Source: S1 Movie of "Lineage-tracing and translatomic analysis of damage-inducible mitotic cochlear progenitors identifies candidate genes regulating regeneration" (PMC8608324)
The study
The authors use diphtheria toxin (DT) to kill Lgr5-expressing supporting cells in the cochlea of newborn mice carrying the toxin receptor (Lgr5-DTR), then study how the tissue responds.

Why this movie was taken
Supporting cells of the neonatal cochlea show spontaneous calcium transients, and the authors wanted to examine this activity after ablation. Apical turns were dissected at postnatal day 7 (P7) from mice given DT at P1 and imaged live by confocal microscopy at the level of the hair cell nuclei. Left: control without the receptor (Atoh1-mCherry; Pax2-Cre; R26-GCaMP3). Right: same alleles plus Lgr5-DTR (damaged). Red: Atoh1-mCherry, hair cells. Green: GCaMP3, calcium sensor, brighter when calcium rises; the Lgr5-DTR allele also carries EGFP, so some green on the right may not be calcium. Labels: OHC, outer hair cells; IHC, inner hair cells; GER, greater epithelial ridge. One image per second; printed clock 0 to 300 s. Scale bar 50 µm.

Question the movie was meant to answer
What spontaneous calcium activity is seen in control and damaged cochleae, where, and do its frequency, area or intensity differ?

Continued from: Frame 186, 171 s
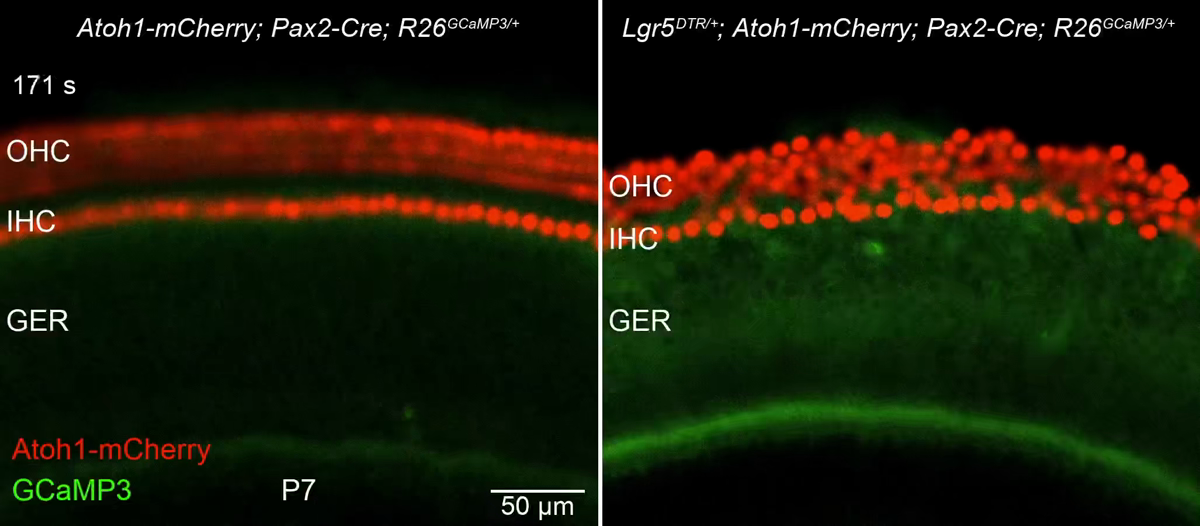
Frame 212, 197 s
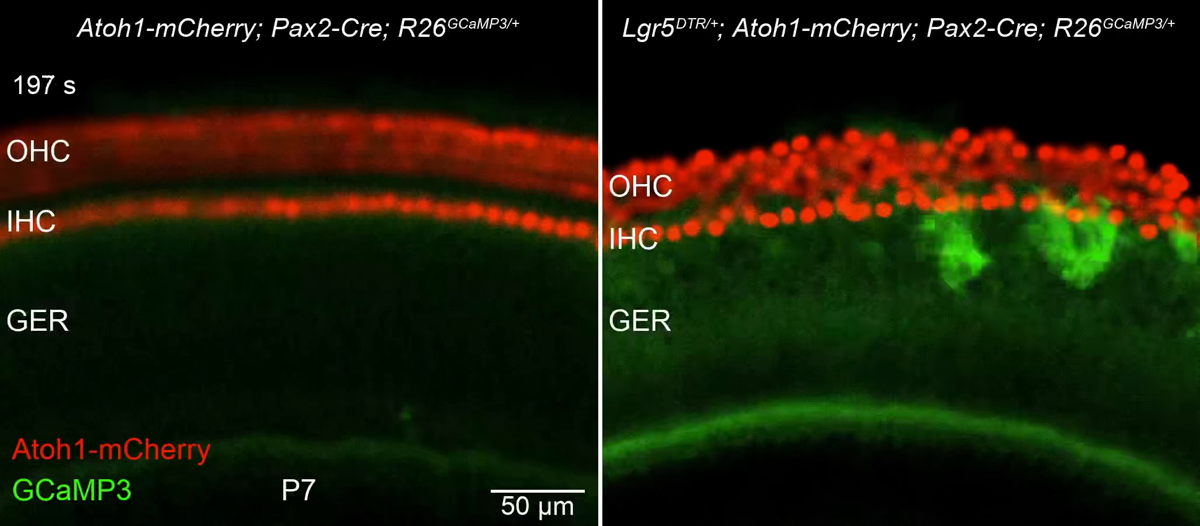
The damaged GER keeps generating large transients that start beside the hair cells and spread along them. At 174 s a group about 44 by 42 µm fires beside and across the IHCs; by 176 s it spans about 87 by 59 µm, its front running one way along the row at 15–20 µm/s while its origin recovers. By 178–180 s only scattered active cells remain at that leading flank, as expected when late recruits recover last. Signal again reaches the narrowed gap before the OHCs. Two cells inside its territory stay bright until about 193 s, again showing prolonged or renewed calcium in individual cells.

From 189 to 193 s a bright group of about 37 by 45 µm fires deep in the GER, well short of the IHCs, and fades. At 194 s another group, about 44 by 45 µm, lights up across the IHCs, and by 196 s it spreads both ways along the row. Its centre clears first, so by 197 s two active patches, about 40 by 50 and 60 by 55 µm, stand on either side of quiet tissue. They are therefore two flanks of one wave, not separate starts. Activity at the field edge from 195 s could be a further start.

The control shows a faint patch about 17 by 28 µm beside its IHCs at 191 s and flickers lateral to the OHCs, so the difference in activity persists in this pair.

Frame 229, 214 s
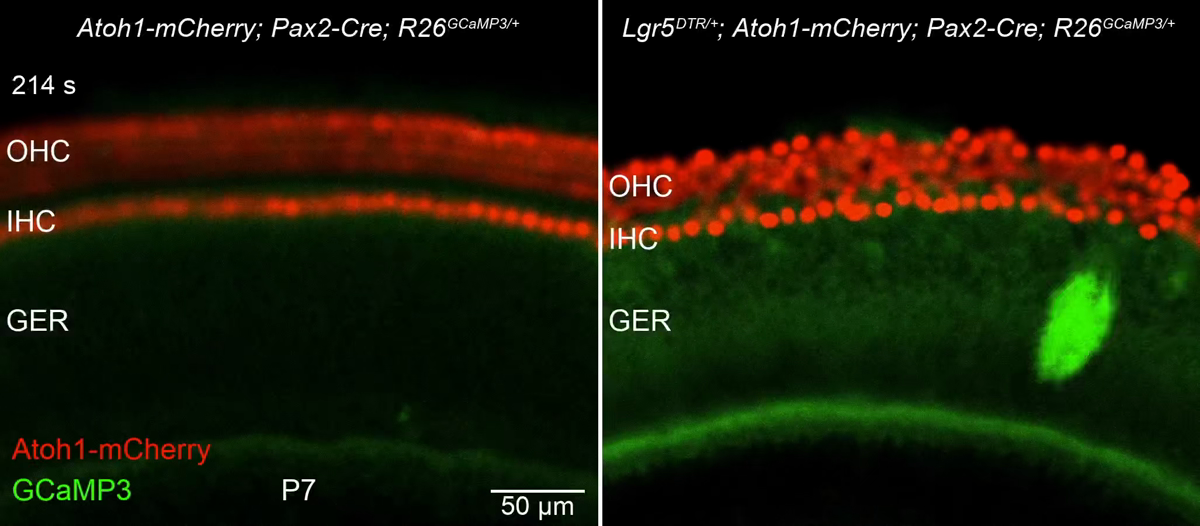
The damaged GER finishes its split wave, hands off to activity deeper in the ridge, and then fires an intense event away from the hair cells. After 197 s one flank lingers beside the IHCs until about 200 s while the other clears by 199 s. At 198 s a patch of about 33 µm lights up just beyond the clearing flank's deep edge, grows to about 45 µm by 199 s and is gone by 202 s. Its place and timing fit recruitment of deeper GER cells by the departing wave, although a narrow quiet strip separates them at first, so an independent start is possible.

The tissue is quiet at 203 s. Groups of about 28 by 32 and 26 by 30 µm flare beside the IHCs at 205 and 207 s, with a smaller one at 210–211 s, and all is quiet again at 213 s. By 214 s a solid, very bright group about 30 by 60 µm is active roughly 20 µm short of the IHCs. So many cells firing within a second suggests strong local release in tightly linked cells. About a third of its area had been active at 198–202 s, so any refractory period there may be under about 14 s.

The control shows only faint flickers, including one in the GER near the IHCs at 206 s; its tissue has drifted partly out of focus, so its weakest events could now be missed.

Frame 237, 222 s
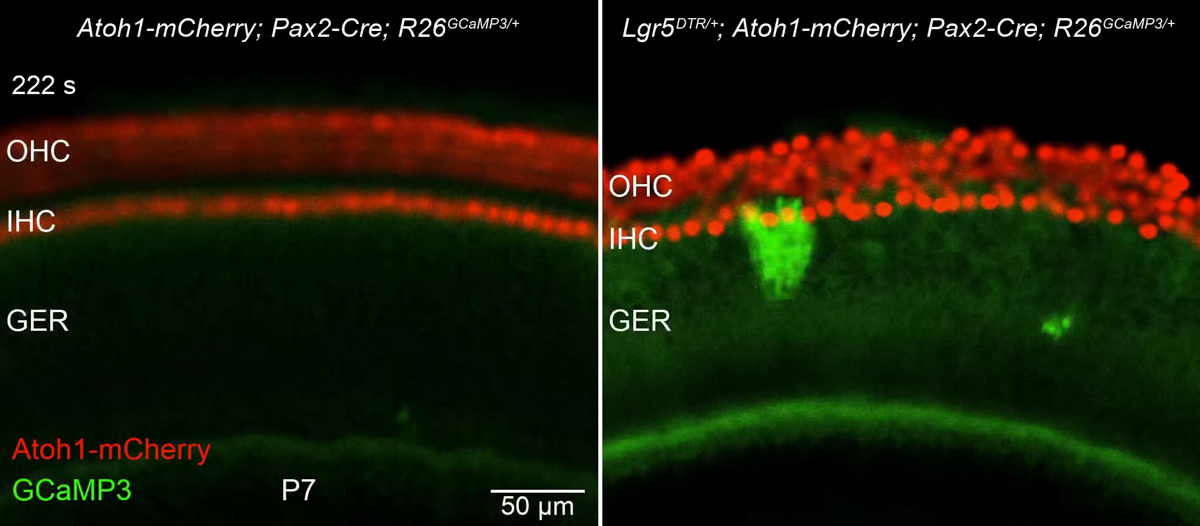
The damaged GER turns the deep event into a spreading wave, clears it, then fires a new group beside the IHCs. From 214 to 215 s active cells expand from about 30 by 60 to 55 by 80 µm, fastest toward the IHCs, where the front gains nearly 20 µm in a second. Weaker signal reaches the IHC row by 216 s, and the interior dims from 217 s. One small dark spot inside it could be a non-responding cell.

Most cells recover by 219 s, but a few inside the original group stay bright through 222 s. Here some early-recruited cells recover last, perhaps through stronger release or renewed calcium entry. Two of them lie where the pair of long-lit cells stayed on until about 120 s, so prolonged calcium may be a property of these particular cells rather than of one event.

By 222 s a group about 40 by 55 µm, nearly absent at 221 s, spans the IHCs and narrowed gap. A weak spot in its territory may have seeded it; over 100 µm of quiet GER separates it from the fading wave, suggesting an independent origin. The control stays quiet.

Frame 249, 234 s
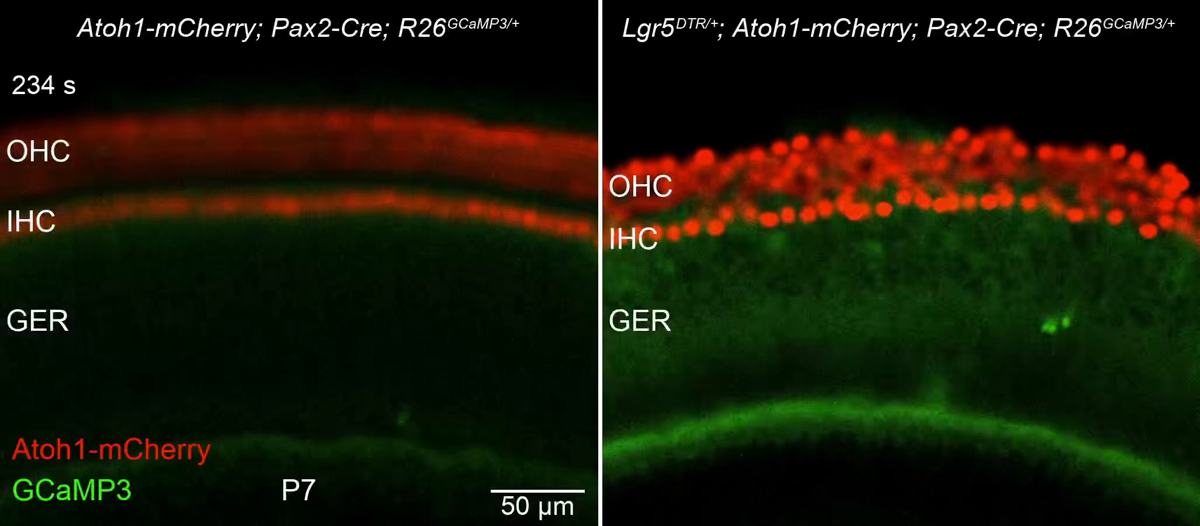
The damaged GER completes the IHC-side wave, then fires two brief events far from the hair cells. From 222 to 224 s the active group widens along the IHC row from about 40 to 60 µm and its deep edge advances about 13 µm, while signal over the IHCs and narrowed gap fades. By 226 s mainly a thin band remains, along the deep tip and one flank. Here cells recruited late recover last, as expected when each cell clears its calcium soon after the front passes.

From 225 s a separate group, peaking at about 34 by 50 µm, is active deep in the GER and clears by 230 s. Another at the deepest GER border, absent at 230 s, peaks near 232 s and is almost gone by 234 s. Neither visibly reaches the IHCs, so not every GER transient need influence them.

Two cells remain bright about 20 s after the 214 s event began, probably from slow clearance or renewed calcium entry.

Control supporting cells also fire clearly: at 229 s a group about 45 µm across lights up across and beside the IHCs, absent at 228 s and nearly gone by 230 s. It is visible although the control has drifted well out of focus, so large events there are unlikely to be missed, but faint ones may be.

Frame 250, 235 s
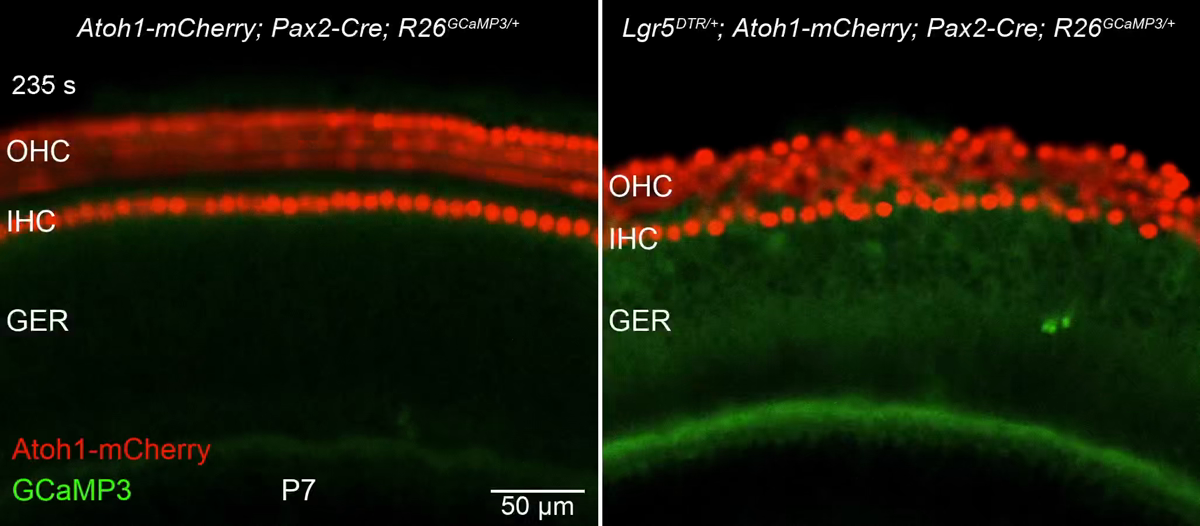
Both epithelia are essentially at rest over this second. In the damaged GER, the event at the deepest border finishes: its last faint trace at 234 s is gone by 235 s, so those cells have cleared their calcium and recruited no visible neighbours. The two mid-GER cells stay bright about 21 s after the 214 s event began, long after their neighbours recovered. That still fits slow clearance or renewed calcium entry, and one second cannot separate the two.

The control GER remains dark. Its hair cells sharpen abruptly and the supporting-cell haze lateral to the OHCs brightens with them, while the damaged side is unchanged; the control most likely comes back toward the imaging plane, so this is not a rise in mCherry or calcium. The IHCs are again separate and evenly spaced, with no group of supporting cells active beside them. The control's quiet here is therefore real, although its faintest earlier flickers, seen out of focus, deserve caution.

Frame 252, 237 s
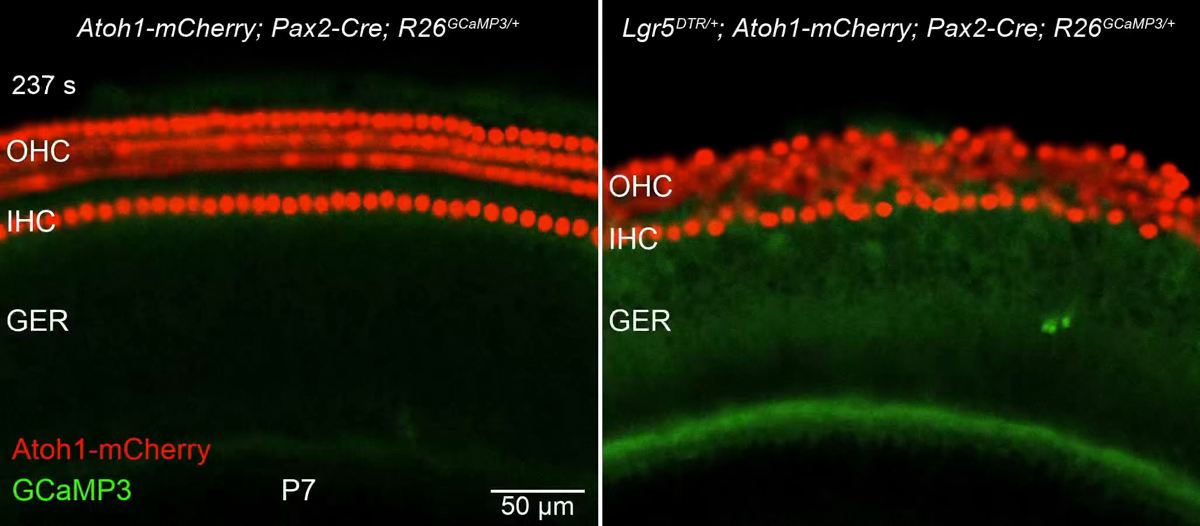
Cells at the lateral OHC edge of the damaged cochlea fire a brief, local calcium transient, while the GER fires no new group. GCaMP3 brightens over roughly 10–15 µm at 236 s and is nearly back to baseline by 237 s. Deiters' or Hensen's cells surviving there are likely sources, though an OHC or a fine process could contribute. The same site has flashed repeatedly, for example near 82, 127, 182 and 210 s, so it probably holds a cell or small cluster that releases calcium on its own. A response this small and short probably reflects limited release that recruits few neighbours, and nothing links it to the GER.

The two mid-GER cells hold their signal about 23 s after the 214 s event began, with little decline. That slightly favours continued release or calcium entry over slow clearance, but the interval is short.

The control's supporting cells remain quiet. Its three OHC rows are clearly separate again as its focus recovers, so this quiet is unlikely to be a loss of image detail.

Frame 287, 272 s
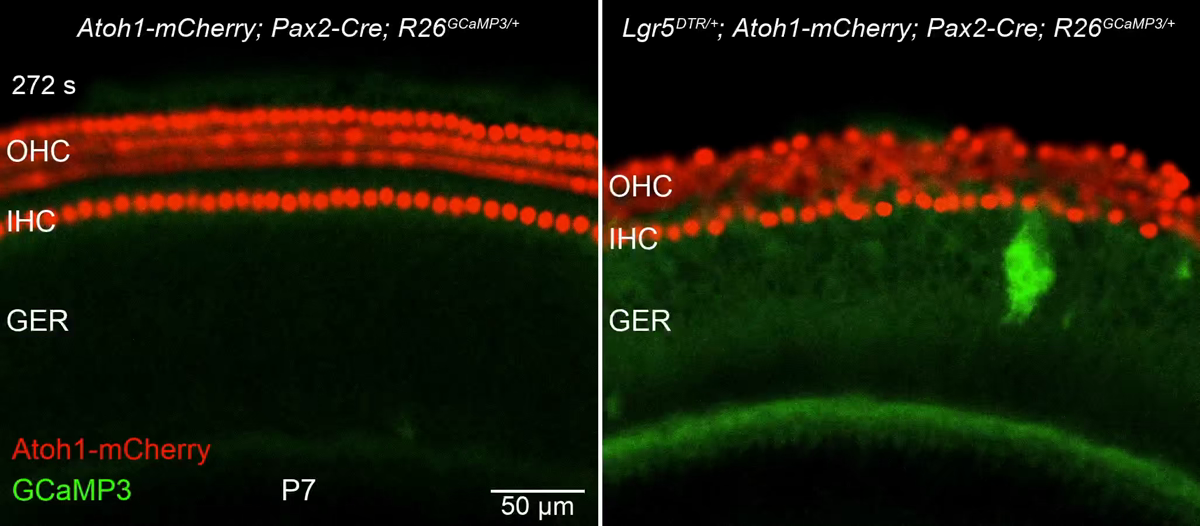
The damaged GER passes through about 30 s of small, local firing, then produces another strong transient. A mid-GER group starts at 249 s, peaks near 252 s at about 28 by 38 µm and fades by 255 s. A brighter spot persists at its deep side from 258 to 262 s with a few weak cells toward the IHCs, and a patch about 20 µm across fires nearer the IHCs at 267–268 s. This fits repeated low-level release that recruits few neighbours. At 271 s a cluster under 20 µm appears just beside this territory, and by 272 s it is a compact group about 25 by 55 µm, narrowing to a tip at the IHC row. Earlier firing might have primed it, but only proximity links them.

The two long-lit cells recover separately: one is dark by 260 s, while the other fades gradually through 272 s, nearly 60 s after the 214 s event. Each cell therefore seems to set its own recovery, unlike the earlier pair. Impaired calcium clearance or continuing entry remains possible.

In the control, cells beside and between the IHCs fire over about 32 by 33 µm at 251–253 s, with finger-like signal reaching the pillar region, as expected for inner phalangeal cells. One cell lateral to the OHCs then lights up at 266 s and is quiet by 268 s.

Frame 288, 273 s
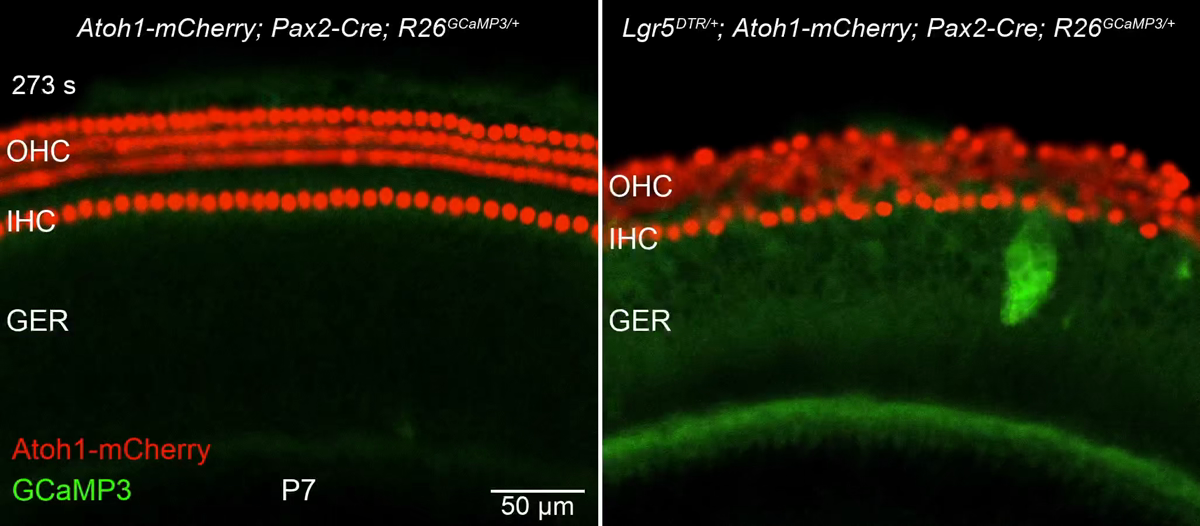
Cells in the damaged GER are already past the peak of the transient seen at 272 s, and it stays local. Within a second GCaMP3 dims across the group, most on the IHC side, while cells at its deep end stay brightest, so calcium clearance has begun to outpace release there. The active area hardly grows, from about 25 by 55 to 30 by 55 µm, with weak signal filling in beside the tip near the IHCs. By contrast, the compact 214 s group spread widely in its first second. Here ATP release was probably too weak to recruit more than the immediate neighbours, or those neighbours were less responsive after the recent small events at this site. The IHCs show no clear added signal.

A small spot beside the IHCs at the field edge has stayed lit since about 267 s, too briefly to interpret. The control remains quiet; its OHC rows sharpen again without any change on the damaged side, more likely a small focal shift than a change in its cells.

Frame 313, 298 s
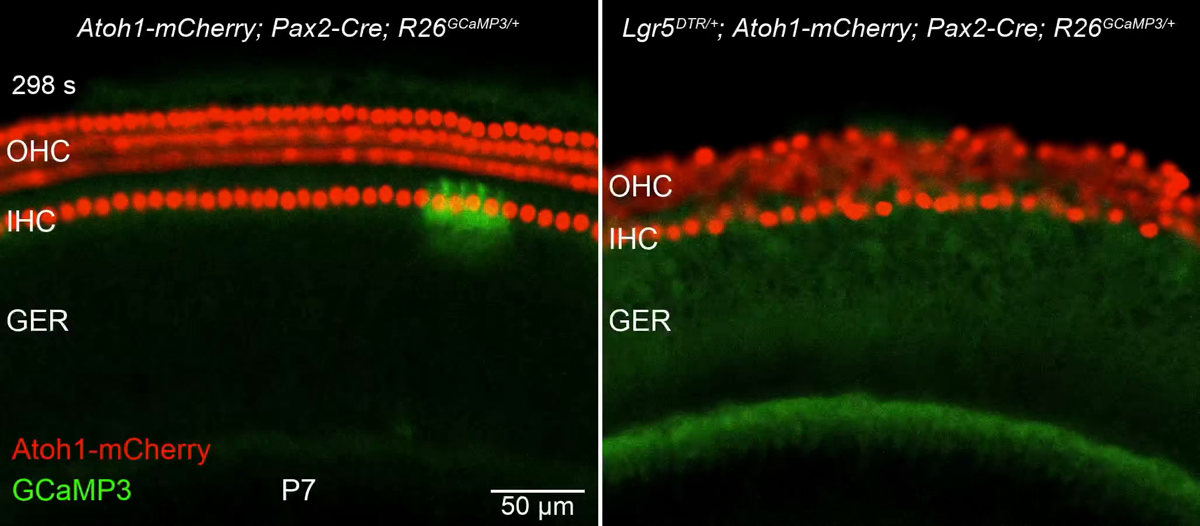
Supporting cells beside the IHCs in the control fire their largest transient since about 8 s, so intact cochlea keeps the signalling machinery but uses it less often in this pair. The group, absent at 297 s, spans about 48 by 42 µm by 298 s, and finger-like signal passes between the IHCs toward the pillar region. That shape suggests inner phalangeal cells, which wrap IHCs, with border cells and nearby GER; an IHC contribution cannot be excluded.

The damaged GER clears the 272 s group by about 275 s, then fires a run of brief groups at the hair-cell border: about 55 by 40 µm at the field edge (276–277 s), a small spot in the narrowed gap (282 s), 37 by 54 µm across the IHCs (286–288 s), a narrow band of 20 by 40 µm (290–292 s) and 41 by 40 µm across the IHCs (293 s). Each lasts only about 2–5 s and none spreads far, so release here probably recruits few cells beyond the inner phalangeal and border region. A lateral OHC-edge spot joins at 294 s. By 298 s only diffuse glow remains; the field-edge spot faded after 286 s, confirming reversible calcium. Quiet damaged tissue beside an active control shows why event counts need the full recording.

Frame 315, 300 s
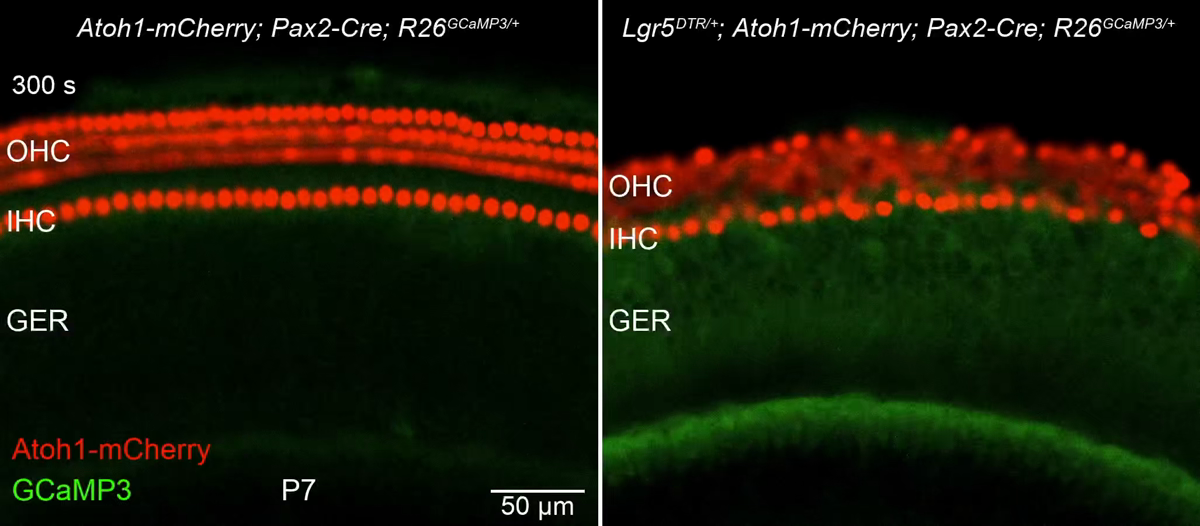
Control supporting cells beside the IHCs pass their transient sideways and then shut it off within about 2 s. By 299 s the group's centre dims while its edges advance along the IHC row, widening it from about 48 to 65 µm. The brightest cells now lie at one new flank, on both sides of an IHC, as expected for inner phalangeal or border cells newly recruited by ATP or through gap junctions. By 300 s only a faint haze remains on the GER side, so calcium clearance is fast across the whole group. Signal over the IHCs vanishes too, leaving its source unresolved.

Damaged supporting cells fire nothing new. Over the whole recording, this damaged cochlea fired roughly 30 groups of about 600 µm² or more, against seven in the control, all of those beside the IHCs. Its biggest waves also covered up to four times the area of the control's largest, while most of its events were of similar size to the control's. Some of its cells stayed lit for tens of seconds, unlike any control group. Intensity is harder to compare because of EGFP and focus, and one pair cannot establish the difference.

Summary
Supporting cells of the neonatal cochlea release stored calcium in brief local bursts. Work in other preparations attributes this to ATP acting on P2RY1, with ion efflux exciting IHCs (PMC7015667); the movie shows only the calcium. Control supporting cells are mostly at rest and fire seven clear transients beside and between the IHCs, near 7, 91, 101, 119, 229, 252 and 298 s, each gone within about 3 s. The damaged GER, beside scrambled OHC rows, fires roughly 30 comparable groups, in bursts separated by lulls, as at 51–73, 135–147, 158–170, 174–234 and 271–295 s. Its largest wave starts as a small group at 58 s, reaches about 90 by 100 µm at 63 s with a front near 10 µm/s, widens to about 120 µm by 66 s, then collapses by 68 s. Most cells recover within seconds, although some stay lit for tens of seconds. Surviving cells therefore retain both calcium release and neighbour recruitment six days after toxin.

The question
Largely answered for this pair. Control events all lie within about 50 µm of the IHCs, with small flickers lateral to the OHCs. Damaged tissue fires beside the IHCs, in the narrowed gap before the OHCs, deep in the GER (17, 51, 91, 190, 214, 226 s), at its deepest border (158, 161, 232 s) and at one lateral OHC-edge site that flashes about every 17–55 s. Groups of about 600 µm² or more number about 30 after ablation against seven, and the average active area is roughly 17 times larger. Typical event area overlaps (control about 600–2,700 µm²; most damaged events 600–3,500 µm²), but the biggest damaged waves reach about 5,600 and over 10,000 µm². Rises above local baseline look larger in damaged tissue, but EGFP, unknown display scaling and the control's loss of focus until about 235 s leave intensity unresolved. One pair cannot establish a general effect.

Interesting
1. The same two damaged-GER cells stay lit after two separate events: together until about 120 s, then from 214 s until about 260 and 275 s. Repetition suggests a property of those cells, such as prolonged calcium entry, poor clearance or stress. The duration is well supported, the cause is not. Track single cells with a red calcium sensor and a viability dye, then block SERCA or remove external calcium.

2. Refractoriness is weak or patchy. At 69 s IHC-side cells that had peaked at 65–66 s fire again within about 4 s, yet at 70–72 s another group stops exactly where a smaller wave had been. Confidence is moderate for the first, low for any cause of the second. Paired ATP puffs at varied intervals, with coupling mapped by dye transfer, would separate refractoriness from coupling boundaries.

3. Damaged tissue starts events deep in the GER, where this control starts none. Ablation may raise ATP release or slow ATP breakdown there, or the two explants may differ in focal depth. Signal crossing the IHCs toward the OHCs is not specific to damage, since control events at 7, 119, 252 and 298 s also reach the pillar region, and GER waves travel to Deiters' cells in intact neonatal cochleae (PMC6484507). Repeat with matched focal stacks, an ATP sensor and P2RY1 or connexin blockers.

